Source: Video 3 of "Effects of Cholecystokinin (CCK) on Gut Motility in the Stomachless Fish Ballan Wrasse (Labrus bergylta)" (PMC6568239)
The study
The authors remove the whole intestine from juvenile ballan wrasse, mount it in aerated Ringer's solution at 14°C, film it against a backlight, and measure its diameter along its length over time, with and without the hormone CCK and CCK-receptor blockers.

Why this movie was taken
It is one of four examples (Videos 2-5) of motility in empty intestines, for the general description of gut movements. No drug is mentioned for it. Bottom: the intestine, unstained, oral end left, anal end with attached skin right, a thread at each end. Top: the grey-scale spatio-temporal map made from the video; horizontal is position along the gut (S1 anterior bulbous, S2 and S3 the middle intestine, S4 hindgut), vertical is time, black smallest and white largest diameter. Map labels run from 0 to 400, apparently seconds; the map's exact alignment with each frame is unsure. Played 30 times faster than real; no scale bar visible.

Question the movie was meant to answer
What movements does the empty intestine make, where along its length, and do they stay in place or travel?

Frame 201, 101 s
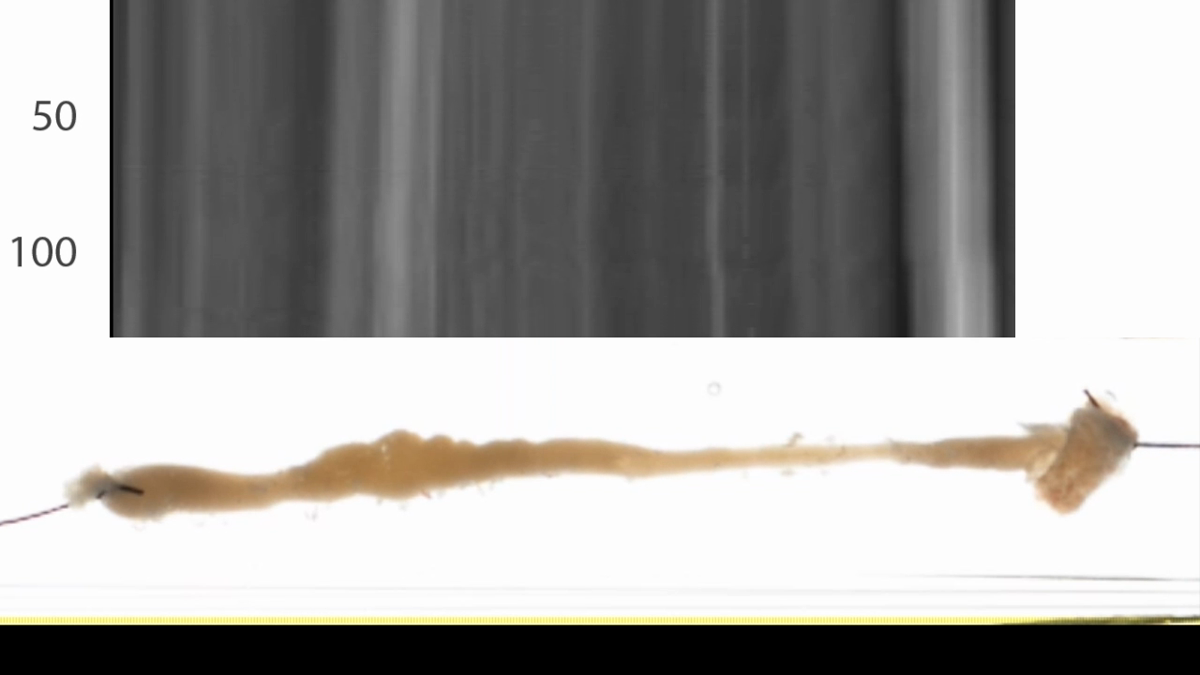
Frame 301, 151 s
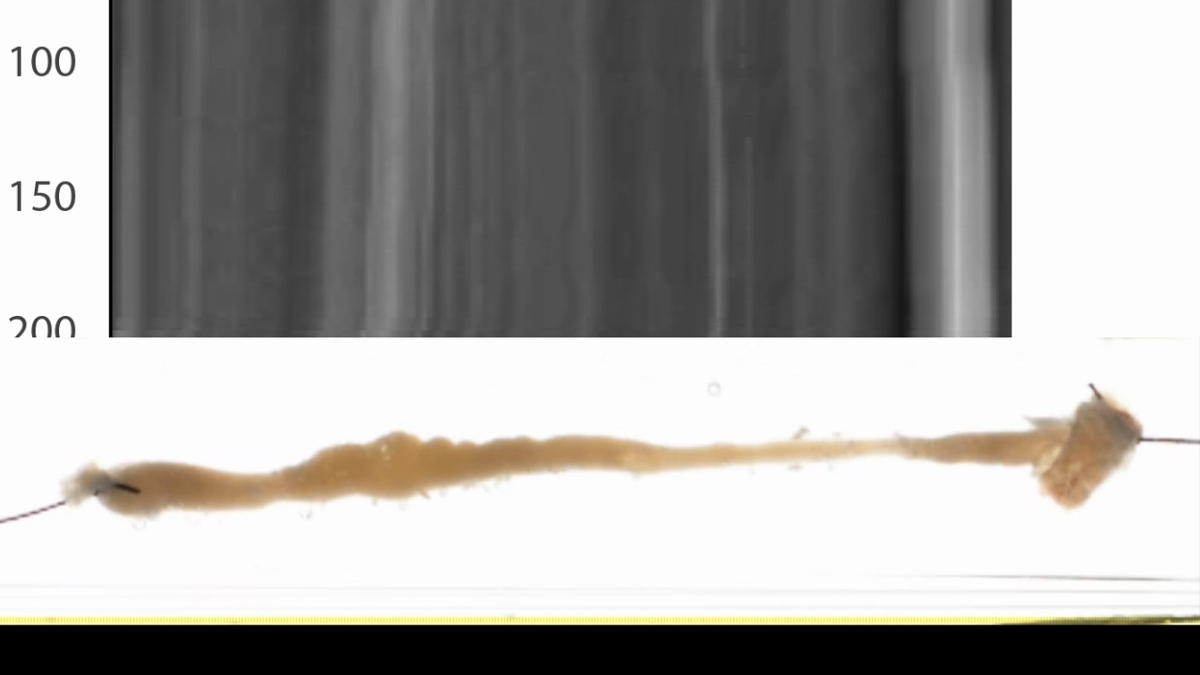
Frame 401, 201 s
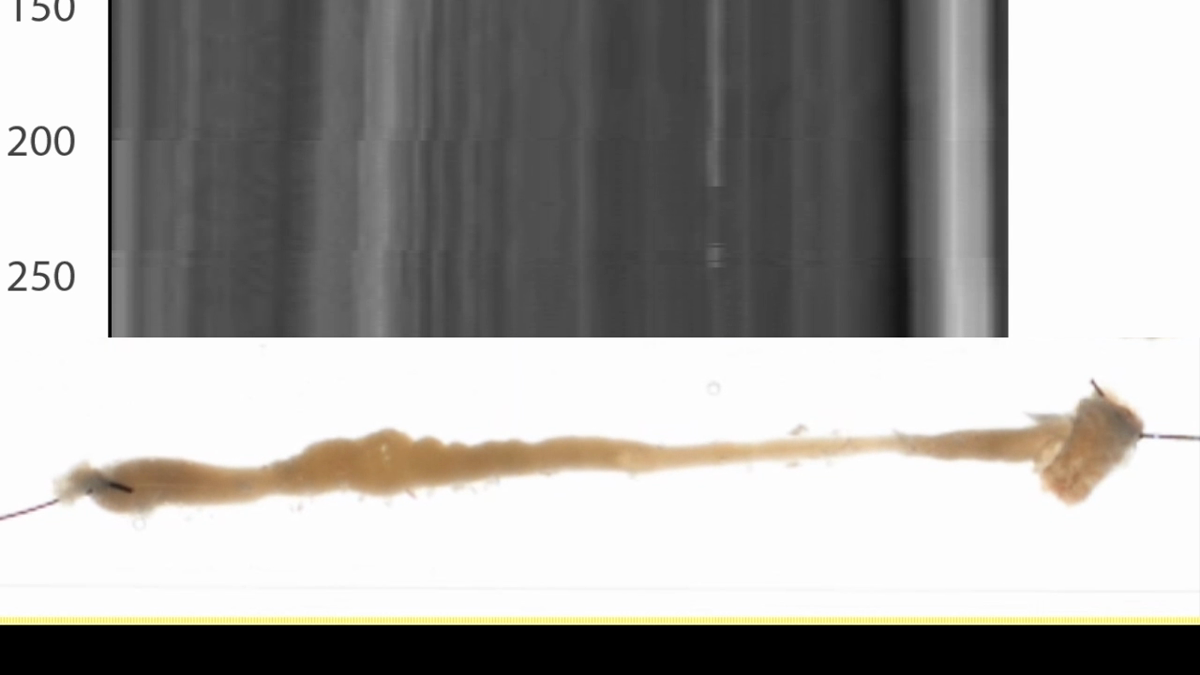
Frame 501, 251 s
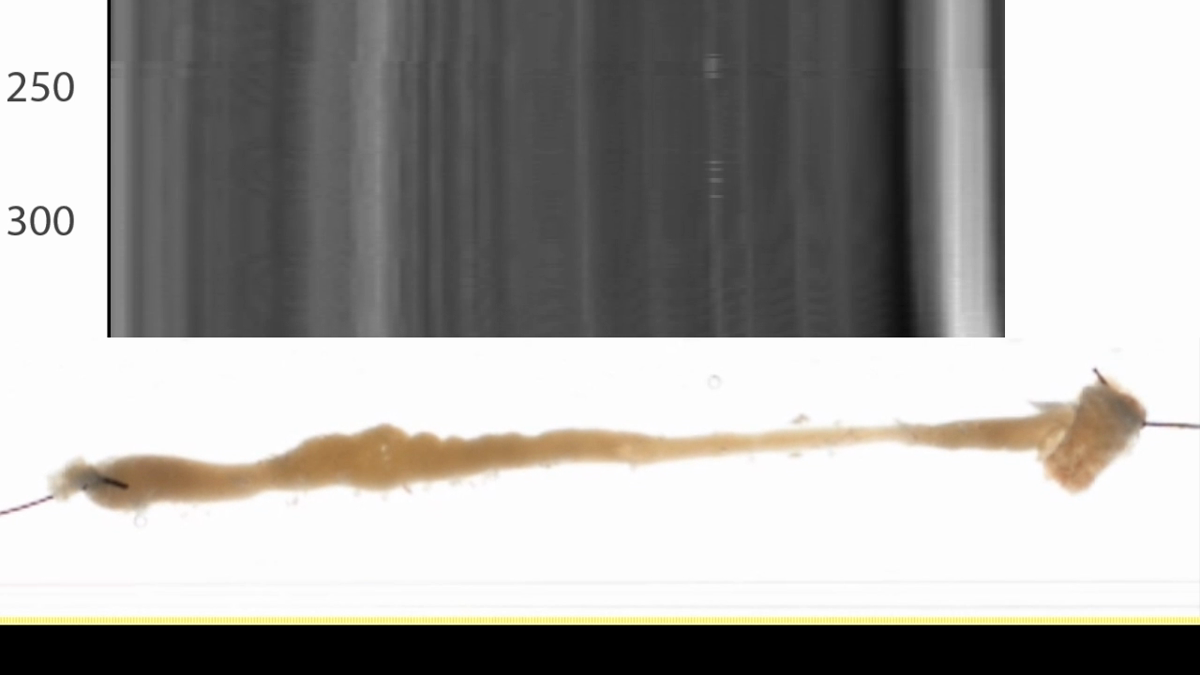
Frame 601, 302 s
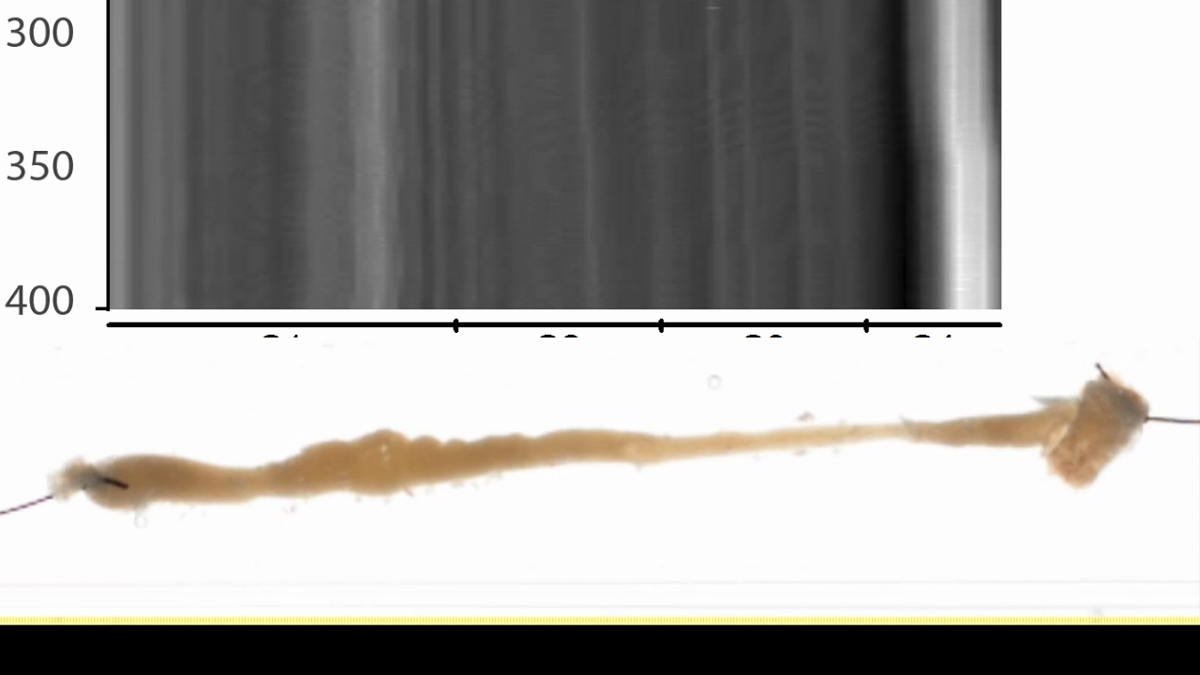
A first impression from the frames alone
The S1 bending rhythm keeps its beat through a tug, a jolt and a posterior lift. The neck and bulge bend sideways without closing. Noted neck peaks (about 90, 131, 168, 205, 240-248, 283, 324 and 362 s, with another near the end) fall within about 3 s of one ladder with steps of 38-39 s. Neither the oral tug at 198-199 s, the field jolt at 242 s nor the posterior lift from about 320 s visibly resets this ladder. A slack tube in free sway should change phase or rate when its tension changes, so a clock is likely. Inference: either a pacemaker in the wall drives weak one-sided longitudinal shortening, or a periodic part of the apparatus (pump, aeration, cooling at 14°C) drives the tube. The similar 38-40 s interval noted in other guts of the study does not decide between these, because those guts may share the same apparatus and temperature. If the clock is muscular, slow waves here engage longitudinal but not circular muscle.

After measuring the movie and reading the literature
A steady 38-second bending beat in fish gut
In one isolated wrasse gut the front part bent from side to side about every 38 seconds with little narrowing and no detectable change of timing after three disturbances, at a rate close to that of travelling ring contractions in the same region of two other guts.

First, what is missing: no dead or calcium-free gut, nerve block, still bath or voltage record exists in these files, so cause and mechanism are untested.

What is seen is clear. In this one gut, the front part swings sideways about every 38 s for eight cycles. Sixteen turning points fit a 38.2-s ladder with 2.1 s rms error. The swing starts weakly near 90 s, irregularly (misses of -3.5 and +5.4 s), and grows to about 10 px peak to peak.

None of three disturbances resets it detectably: shifts are 0.1 ± 1.3 s after the pull at 198 s, -2.0 ± 1.3 s after the jolt at 242 s, and 1.2 ± 1.3 s at the later posterior shift. The test is modest: both knocks fell late in the cycle, and shifts of two to four seconds could hide. The 'lift' is sideways motion, since the gut hangs vertically under a weight.

The apparatus is an unlikely driver. Tube wall, oral thread and background show no comparable motion. At 248-320 s the posterior gut is almost still, although drift makes other windows less clean.

The sister movies are the best evidence for muscle. In both that are long enough, the same region carries travelling rings at similar tempo: 35-39 s in Video 5, once its time base is set by its printed map, and about 40 s in Video 2, where fits are weaker and bending also occurs. The periods are similar, not identical. Bending with almost no narrowing was seen only in the main movie.

Wall length from suture to x385 varies by about 0.35%. The lower margin varies more than the upper at all three sites, strongly only at x420. Diameter changes by 1% or less at most sites. Uneven longitudinal shortening fits, but bending itself stretches one side, and faint circular waves buckling a slack bulb, or rotation, remain possible.

The paper plots rings without timing them, and its diameter method cannot see bending. Supplementary Fig 1, which maps this gut, was available only as a legend. The nearest opened paper, on barramundi, reports proximal contractions about every 40 s and longitudinal contractions, both surviving nerve block, with longitudinal muscle thin on one side. What remains new is one wrasse gut showing this tempo as bending. Tracking both margins in the original recordings with calcium-free Ringer's, nerve block and a still bath would decide it, as would checking whether six guts filmed together beat in phase.

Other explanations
1. Periodic apparatus drive (pump, aeration, cooling), about 12%. For: similar equipment and similar periods. Against: wall, thread and brightness carry no such motion, posterior gut almost still at 248-320 s, and sister guts show travelling rings, which a pump would not mould. Entrainment of muscle by a thermal cycle is not excluded, and no still-bath test exists.
2. Passive sway of a slack weighted tube, about 3%. Against: a short weighted pendulum in fluid should swing in about a second and damp (inference); this grows for 300 s and keeps its period.
3. Buckling from faint circular waves or fluid shifts in a slack bulb, or rotation seen in projection, about 25%, within muscular origin for the most part. For: width changes up to 1.6% with position-dependent phase, and a travelling part of the bend. Against: widths are small, patchy and slope-sensitive. One camera cannot separate rotation from bending.
4. Tracking or handling artefact, about 2%. Steps at 198 and 242 s also mark the printed map near 200 and 240 s, but are single steps and were excluded from the fits.
Percentages overlap because rival 3 can also be muscular.

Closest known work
Nearest: PMC12819503 (opened by passages), isolated barramundi intestine. Same: proximal antegrade contractions about every 40 s (1.5 per min) and rhythmic longitudinal contractions (0.9 per min), both TTX-resistant, sometimes simultaneous; longitudinal layer thin at the mesentery. Left as new: in one wrasse gut, a timed sideways bend of the anterior bulb at this tempo with little diameter change.
PMC3991651 (opened by passages), rat duodenum pendular longitudinal activity; mammal, perfused, lateral bending limited as a nuisance.
PMC5900429 (opened by passages), mapping review: longitudinal contraction at mesenteric and antimesenteric duodenum differs; no fish bending seen.
PMC7877642 (opened by passages), ballan wrasse, same group and method; general mention of Cajal pacemakers.
PMC8021958 (opened by passages), ballan wrasse serotonin: no regular waves in control guts, which does not favour a constant spontaneous rhythm; rhythmic waves at 1.6 uM.
PMC6568239 is the source.

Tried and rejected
Assigning Video 5 about 1 s per kept frame gave 48-49 s, which would have argued against a common rate; its printed map gives 36 s and the file spans the 400-s map, so 0.75 s per kept frame was used. The first Video 5 crop was wrong for indices 195-266 and was redone. The first control script failed after the wall tracks, so the right thread was not measured. Template tracks T230, B230, M330 and M385 slipped and were not used; axial tracks before 150 s were unusable. Midline traces of the pale middle gut in Videos 2 and 5 were unstable and ignored. Whole-record spectra at x450-940 peak near 90-118 s, not 38 s, reflecting drift and steps. Segment period fits (35.0-43.5 s) are poorly constrained. Searches for fish slow waves and lateral gut bending gave no direct match.

